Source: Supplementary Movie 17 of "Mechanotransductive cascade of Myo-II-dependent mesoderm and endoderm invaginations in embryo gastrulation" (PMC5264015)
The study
The authors load ventral (mesoderm) cells of living Drosophila embryos with liposomes containing magnetic nanoparticles and place a row of iron micro-magnets close by. A magnetic field switched 60 s on, 60 s off applies periodic forces to the cells, to imitate the cell-apex pulsations that depend on the gene snail (sna). They test what such forces do to Rok, Myosin-II and tissue shape.

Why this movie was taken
It belongs to a set filming Rok-GFP (green; Rok is the kinase Myosin-II activity needs) in wild type, sna RNAi, and stimulated embryos. Here the embryo was injected with sna and fog RNAi and stimulated (Fog is a secreted signalling protein). Red is probably the rhodamine-labelled liposomes. Spinning-disc imaging, probably a ventral view. The row of dark blobs at the start is most likely the micro-magnet shadow; in a companion experiment the array was removed partway to expose the cells. Stated duration 1080 s, 100 frames (about 11 s apart if evenly spaced). No scale bar or clock.

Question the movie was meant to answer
With sna and fog both targeted, how are Rok-GFP distribution, cell apices and tissue shape affected, if at all, during and after periodic magnetic stimulation?

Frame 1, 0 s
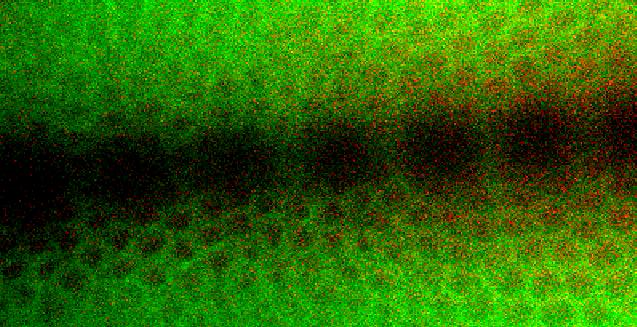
The ventral epithelium of this Drosophila embryo is the sheet that normally becomes mesoderm. In wild type, Snail drives unstable pulses of apex constriction. Fog, secreted by the same cells, signals through G proteins and RhoGEF2 to Rho1, which recruits Rok to the medial apex. Rok activates Myosin-II there, so the apices shrink stably and the sheet folds inward. Earlier work suggests the pulses mechanically trigger this Fog-dependent step. However, fog mutants still invaginate, with uncoordinated constriction, because T48 works in parallel (PMC7054018). Here RNAi targets both genes, so magnetic forces stand in for the missing pulses while the proposed relay, Fog, should also be depleted. If force needs Fog to act, Rok should stay dispersed and the tissue flat; clustering or folding would point to a Fog-independent route or incomplete knockdown. The label is uncertain: the paper's file for its stimulated sna fog Myosin-II-GFP movie holds the same frames, so "Rok" may be Myosin-II throughout.

At the start the cells look unconstricted. Beside the magnet row they form a mosaic of similar-sized units, with Rok-GFP diffuse around rounder, dimmer centres, probably nuclei. No medial-apical foci or furrow can be made out. The probable liposome signal is stronger toward one end, so loading may be uneven. The magnets shadow the cells most directly stimulated, so Rok's state there cannot yet be judged.

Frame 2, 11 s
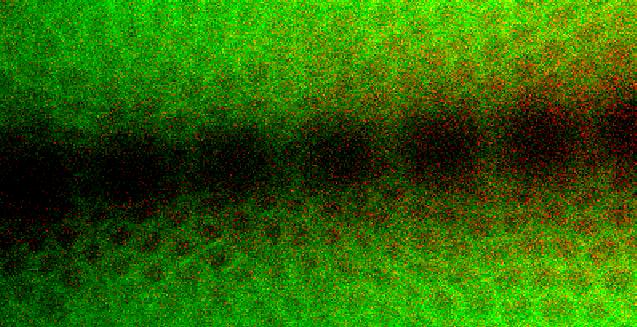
The ventral cells do not visibly change over these 11 s. Beside the magnet row, the same Rok-poor centres sit in nearly the same places with the same spacing, so the cells have neither shrunk their apices nor been pulled together by a detectable amount. Rok-GFP is still diffuse between those centres, with no medial foci. The cell outlines look a little fainter, but that is within the noise and a slight focus shift would explain it, so it is not evidence of Rok redistribution.

This is too short to test the pathway. In wild-type mesoderm a single apical pulse takes about a minute or more, and stable medial Rok builds up over minutes. Eleven seconds is also only a fraction of one 60 s magnet phase, and the frames do not show whether the field is on. The stillness therefore serves as a baseline: resting, unconstricted cells, with those under the magnets still hidden.

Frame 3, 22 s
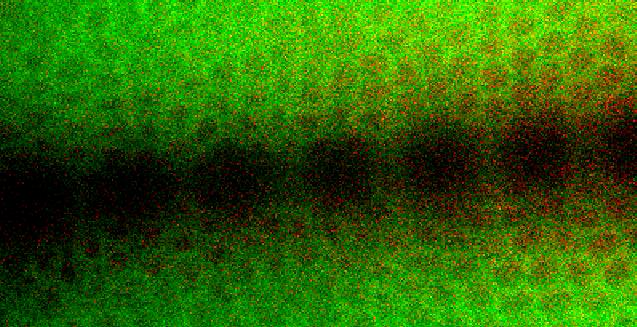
The ventral cells show no Rok response, but the sheet and the magnet array slip past each other. The magnet shadow moves sideways by about half a cell width with its spacing unchanged, while the cells on both flanks move about a fifth of a cell the opposite way. The same Rok-poor centres can still be recognised, and they keep their spacing. Cells on the two flanks move together, so this is not constriction, which would draw them toward each other, nor attraction of both flanks toward the row. More probably the array, the embryo or both were displaced.

The mosaic beside the less-loaded end of the row loses some contrast on one flank, so the focal plane has probably changed depth or tilt relative to the sheet. The fading outlines are therefore not evidence that cells lost Rok. Rok-GFP remains diffuse, with no medial foci or furrow. Because the force on each cell depends on its distance from a magnet, the slip also means that the cells nearest the magnets are not a fixed set.

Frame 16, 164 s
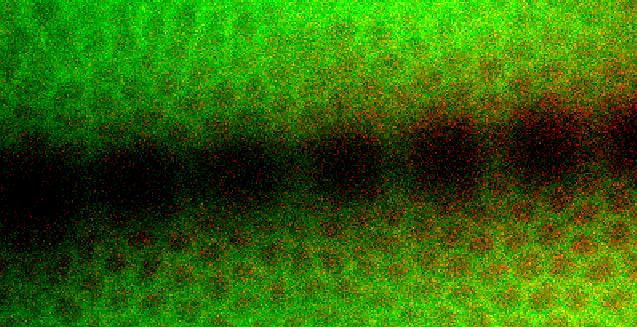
The ventral cells remain a flat, unconstricted sheet, although the whole sheet slides by nearly one cell width across the magnet row between 65 and 98 s. Over half of this happens by 76 s, while the magnets barely move. Both flanks travel together and keep their pattern, so the embryo has probably rolled or been displaced under the array; contracting apices would have drawn the flanks together. The slide is not repeated at the next 60 s marks, so it does not look like a response to each field cycle. The probable liposome signal moves with it, falling on one flank and rising on the other, as expected if loaded cells passed under the row.

On the flank toward which the cells moved, Rok-poor centres then become clearer along the row, starting near the liposome-rich end. They are round, broad and regularly spaced, with Rok-GFP diffuse between them and no medial-apical foci. Some of the cells next to the magnets here were probably shaded before, and they show no clustering either. Faint streaks perpendicular to the row, at the less-loaded end, may be lateral cell borders seen obliquely.

This fits Rok recruitment failing without Fog, but wild-type recruitment takes minutes, so it is too early to conclude that.

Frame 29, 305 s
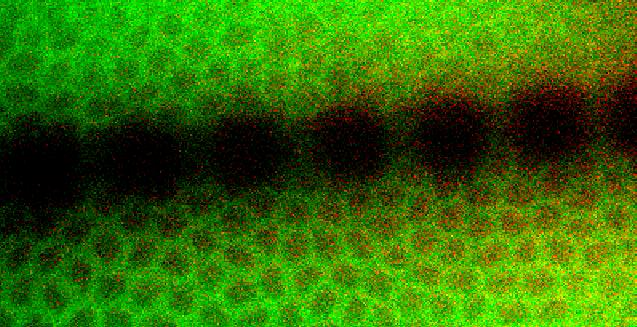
The ventral cells still hold Rok outside their centres and remain a flat, unconstricted sheet, now after 305 s, enough for at least two full field cycles if stimulation is running. On both flanks of the magnet row, away from the liposome-rich end, Rok-GFP resolves into a honeycomb around broad, evenly spaced Rok-poor centres. That is the opposite of medial-apical recruitment, in which Rok would gather over each centre. The cells neither narrow nor crowd toward the row, and I see no reversal in step with 60 s phases.

The honeycomb sharpens steadily, first on one flank and then the other, while the magnet shadow grows crisper and drifts by about half a cell. A changing focal plane or tilt therefore probably explains it better than Rok moving to cell borders. The earlier perpendicular streaks give way to round units, as expected if the cells are now cut more squarely.

This is consistent with force failing to recruit Rok without Fog. However, if the centres are nuclei, the plane may lie below the apices and miss apical Rok, and the cells under the magnets remain hidden.

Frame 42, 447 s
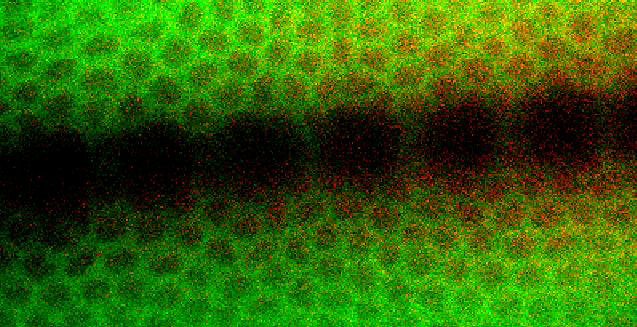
The ventral cells still show no Rok recruitment or folding at 447 s, although between 338 and 382 s the sheet slides by nearly two cell widths across the magnet row, the opposite way to the earlier slide. Most of it happens in about 20 s, the magnets hardly move, and the flanks shift together without crowding. This is too large, and too uniform, to be cells contracting, so the embryo has probably rolled or been moved beneath the array. The probable liposome signal jumps to the other flank with it, as if the loaded cells had passed under the row.

The slide brings cells that were in the magnet shadow out onto one flank. There Rok-poor centres now stand out along almost the whole row, broad, round and evenly spaced, with Rok-GFP in a diffuse mesh and no medial foci. The strongly stimulated cells have therefore not clustered Rok in any lasting way, at least at this depth. On the other flank the mesh stays clear beside the less-loaded end but is faint farther from the row and toward the loaded end, which fits a changed tilt.

The result fits force needing Fog to recruit Rok. But each cell now spends only part of the stimulation near a magnet, and apical Rok may lie outside this plane.

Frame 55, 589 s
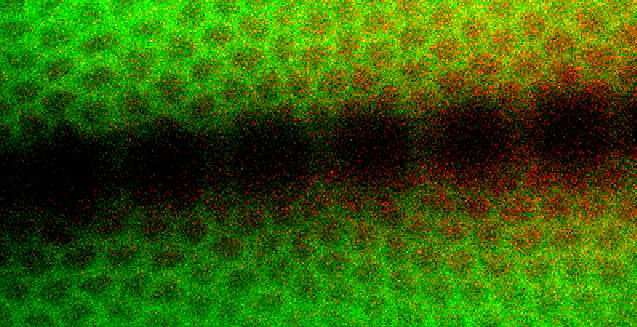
The ventral cells keep Rok out of their centres and stay unconstricted at 589 s, time for four full field cycles if stimulation began with the movie. Beside the less-loaded end of the row, Rok-GFP forms a continuous mesh around broad, evenly spaced Rok-poor centres on both flanks, including the flank where shaded cells emerged earlier.

The sheet is beginning to lengthen. Over this interval cells toward the two ends of the field move about 2% farther apart along the row, on both flanks, while spacing across it hardly changes. This is the opposite of crowding, and it proceeds while the array is in place. The magnet shadow creeps along its own axis by about a third of a cell, more than the cells do, with its spacing unchanged. Neither flank visibly reverses on a 60 s rhythm.

Nearly ten minutes without medial Rok is more telling than the early frames. In the companion stimulated sna RNAi embryo, whose Fog was not targeted, Rok clusters are already visible beside the magnets by about 400 to 550 s. That embryo was viewed nearer the apices, however, so the difference fits a need for Fog but could partly reflect depth.

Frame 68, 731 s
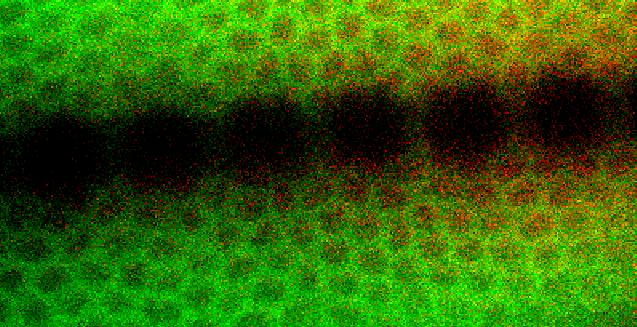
The ventral cells still neither recruit Rok medially nor fold at 731 s, after six full field cycles if stimulation began with the movie. Along the flank that stays clearest, Rok-GFP keeps its diffuse mesh around broad, evenly spaced Rok-poor centres, and no rows of narrowed cells appear beside the magnets. The opposite flank loses its mesh at the less-loaded end, but its centres persist toward the liposome-rich end. That local fading probably reflects tilt or depth, not Rok dispersing.

The magnet shadow moves sideways by about half a cell, gradually and in one direction, and the cells on both flanks move the same way by nearly as much. This is mostly common drift of embryo and array, so few new cells are uncovered, and cells pulled by the field should in any case relax in each off phase. The sheet also goes on stretching: spacing along the row grows by about another 2%, and this time spacing across it grows by a similar amount, so a changing viewing angle or depth may contribute.

The longer silence fits a requirement for Fog downstream of force, though the cells under the magnets now remain unseen and apical Rok could lie out of plane.

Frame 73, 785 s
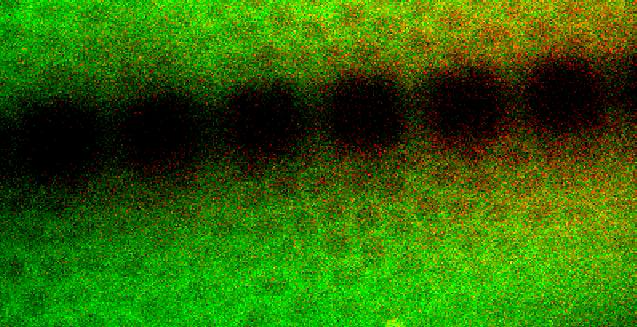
The ventral cells stay unconstricted until 775 s, and the change that follows looks more like lost focus than a Rok response. Until then, Rok-poor centres keep their spacing, but their contrast fades on one flank of the row, while on the other flank they stay clear toward the liposome-rich end. By 785 s the Rok-GFP mesh is weaker everywhere and almost gone along most of the first flank, though some centres remain recognisable. In the same 11 s the magnet shadow steps sideways by about a third of a cell, its edges sharpen, and the cells move the same way by about a fifth of a cell.

Rok is unlikely to fill so many cell interiors in 11 s, and no medial foci replace the mesh. More probably, the preparation or array moved and the focal plane left the level of the nuclei. If that plane is now more apical, the diffuse Rok would argue against hidden apical clusters, but the depth is unknown. A field switch near 780 s could have jolted the setup, although most earlier field marks gave no comparable step. The interval therefore adds little to the Fog test.

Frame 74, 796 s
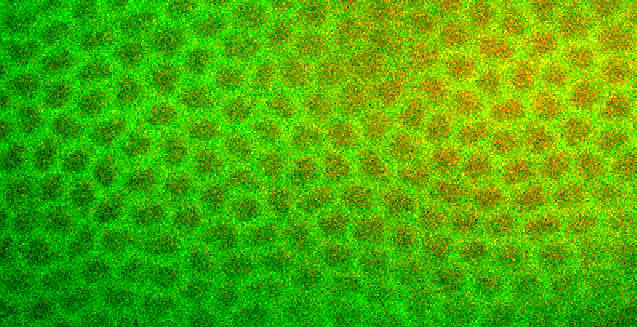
The formerly shaded cells prove to be an unconstricted sheet with no medial Rok, so stimulation has produced no lasting contraction here. The magnet row is gone from one frame to the next, almost certainly because the array was withdrawn, though imaging may have paused for it. The exposed cells form a continuous mosaic: Rok-GFP makes a diffuse mesh around broad, similarly spaced Rok-poor centres, with no furrow or band of crowded cells. The step at 785 s was therefore probably the start of this handling.

In the companion stimulated sna RNAi embryo, with Fog not targeted, the first frames after array removal show plain Rok clusters in a band through cells close to the former row. Their absence here supports force needing Fog to recruit Rok, although a brief pulse could already have relaxed. The centres along the former row lie in the same plane as those beside it, which also argues against an inward fold. However, the sheet shifts by up to about half a cell as the array leaves, so individual cells are only roughly matched, and apical Rok may lie out of plane. The probable liposome signal remains visible over the centres; if these are nuclei, that may be out-of-focus light.

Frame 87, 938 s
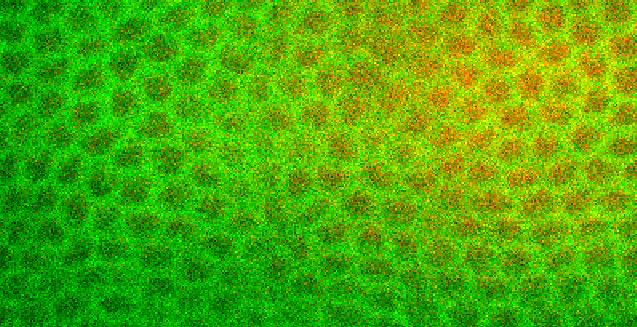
The ventral cells stay unconstricted for more than two minutes after the array is gone, so stimulation has not set off a delayed contraction. Individual cells can now be followed: next to the former row, at the less-loaded end, the same Rok-poor centres persist with the same neighbours. They move across the field together by about a third of a cell, steadily and slightly faster after 873 s than before. Cells toward the two ends separate by nearly 3% along the former row, continuing the lengthening already under way during stimulation, while spacing across it falls by only about 1%. This is the opposite of crowding. Its persistence makes a change of tilt a less likely sole cause, though tilt could contribute.

Rok-GFP stays in a diffuse mesh with no medial foci. The mesh blurs and partly recovers, and fades in places mid-field, which suggests changing depth rather than Rok moving. No cell visibly pulses either, as expected after sna loss, though a plane at the nuclei could miss apical pulses.

This strengthens the case that force has not started a self-sustaining, Fog-independent response, but one embryo without apical views cannot prove Fog is required.

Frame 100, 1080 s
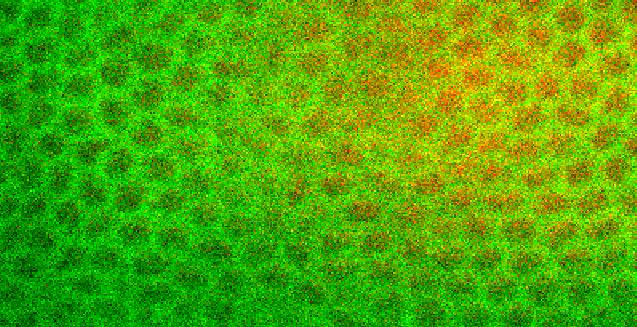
The ventral cells end the movie unconstricted, while the sheet keeps stretching along the former magnet row. Cells near the less-loaded end drift one way and those near the loaded end the other, farther. Their separation grows by about 4% since 938 s and by about 7% since the array left, while spacing across the row changes by only about 1%. The rate is higher than in the first minutes after withdrawal. No furrow forms, and Rok-GFP stays in a diffuse mesh around broad Rok-poor centres, without medial foci.

The stretch began while the magnets were in place and has kept its direction, so tilt or focus alone explains it poorly, although neither is excluded. It lies mainly in the middle and loaded parts of the field. If the row follows the head-tail axis, the tissue may be entering germ-band extension, or being pulled by neighbouring tissue, but the clear narrowing across the axis expected of convergent extension is not seen. Apical constriction should instead crowd the cells.

Nearly five minutes after array withdrawal, no lasting Rok or folding response is visible. That fits force needing Fog to recruit Rok, but apical Rok outside this plane, possibly weak stimulation and the shifting of cells under the array still limit the conclusion.

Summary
In wild-type ventral cells, Snail drives apical pulses, and Fog signals through Rho1 to gather Rok medially, where Rok activates Myosin-II. Here RNAi targets both genes, and magnetic force substitutes for the missing pulses. From 0 to 775 s, the cells beside the magnets stay broad and evenly spaced, with Rok-GFP in a diffuse mesh around Rok-poor centres, probably nuclei. The sheet does not keep its place under the array: it slides by nearly one cell width between 65 and 98 s, and by nearly two the other way between 338 and 382 s, carrying the liposome-rich patch with it. Cells emerging from the magnet shadow show no Rok foci. Focus weakens at 785 s, and by 796 s the array is gone, leaving a mosaic without foci or furrow. Meanwhile the sheet lengthens along the row, by about 6% from 393 to 764 s and about 7% from 796 to 1080 s. No Fog-type response is visible during stimulation or for nearly five minutes afterwards.

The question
The movie answers this partly. With sna and fog both targeted, periodic stimulation produces no visible medial Rok clustering, lasting cell narrowing or folding. In companion movies, wild type forms bright medial Rok and a furrow, unstimulated sna RNAi keeps a diffuse mesh like this one, and stimulated sna RNAi with Fog not targeted forms Rok clusters during stimulation and after array removal. Together these fit the proposal that force needs Fog to recruit Rok. They do not prove it: field timing, force and knockdown are not shown, cells moved relative to the magnets, and the focal plane is mostly at the presumed nuclei, so apical Rok and brief pulses could be missed. In wild type, mesoderm can invaginate without Fog (PMC7054018), so any requirement concerns this rescue. The published file for the stimulated sna fog Myosin-II-GFP movie holds the same frames, so the marker here, Rok or Myosin-II, also needs confirming.

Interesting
1. The sheet lengthens along the row, starting during stimulation and faster later. This could be early germ-band extension or pulling by neighbouring tissue. I am fairly sure of the separation but unsure of its cause, since spacing across the row does not clearly narrow. The unstimulated sna RNAi companion, not matched in stage, did not lengthen clearly along its long image axis. Tracking membranes in 3D, with stage-matched controls, would test it.

2. Rok-GFP is persistently low in the cell centres. If these are nuclei, Rok is mostly cytoplasmic and excluded from them when not recruited. Similar dim bodies appear in the wild-type and sna RNAi companions. A nuclear marker and z-stacks would settle their identity, and would show whether an apical pool exists.

3. The probable liposome signal is stronger toward one end and moves with the cells when the sheet slides, so the patch probably belongs to the tissue. Yet cells there look no more constricted. Greater loading may not overcome Fog loss, though signal may not report force. Measuring bead load and displacement per cell, with and without Fog, would test this.

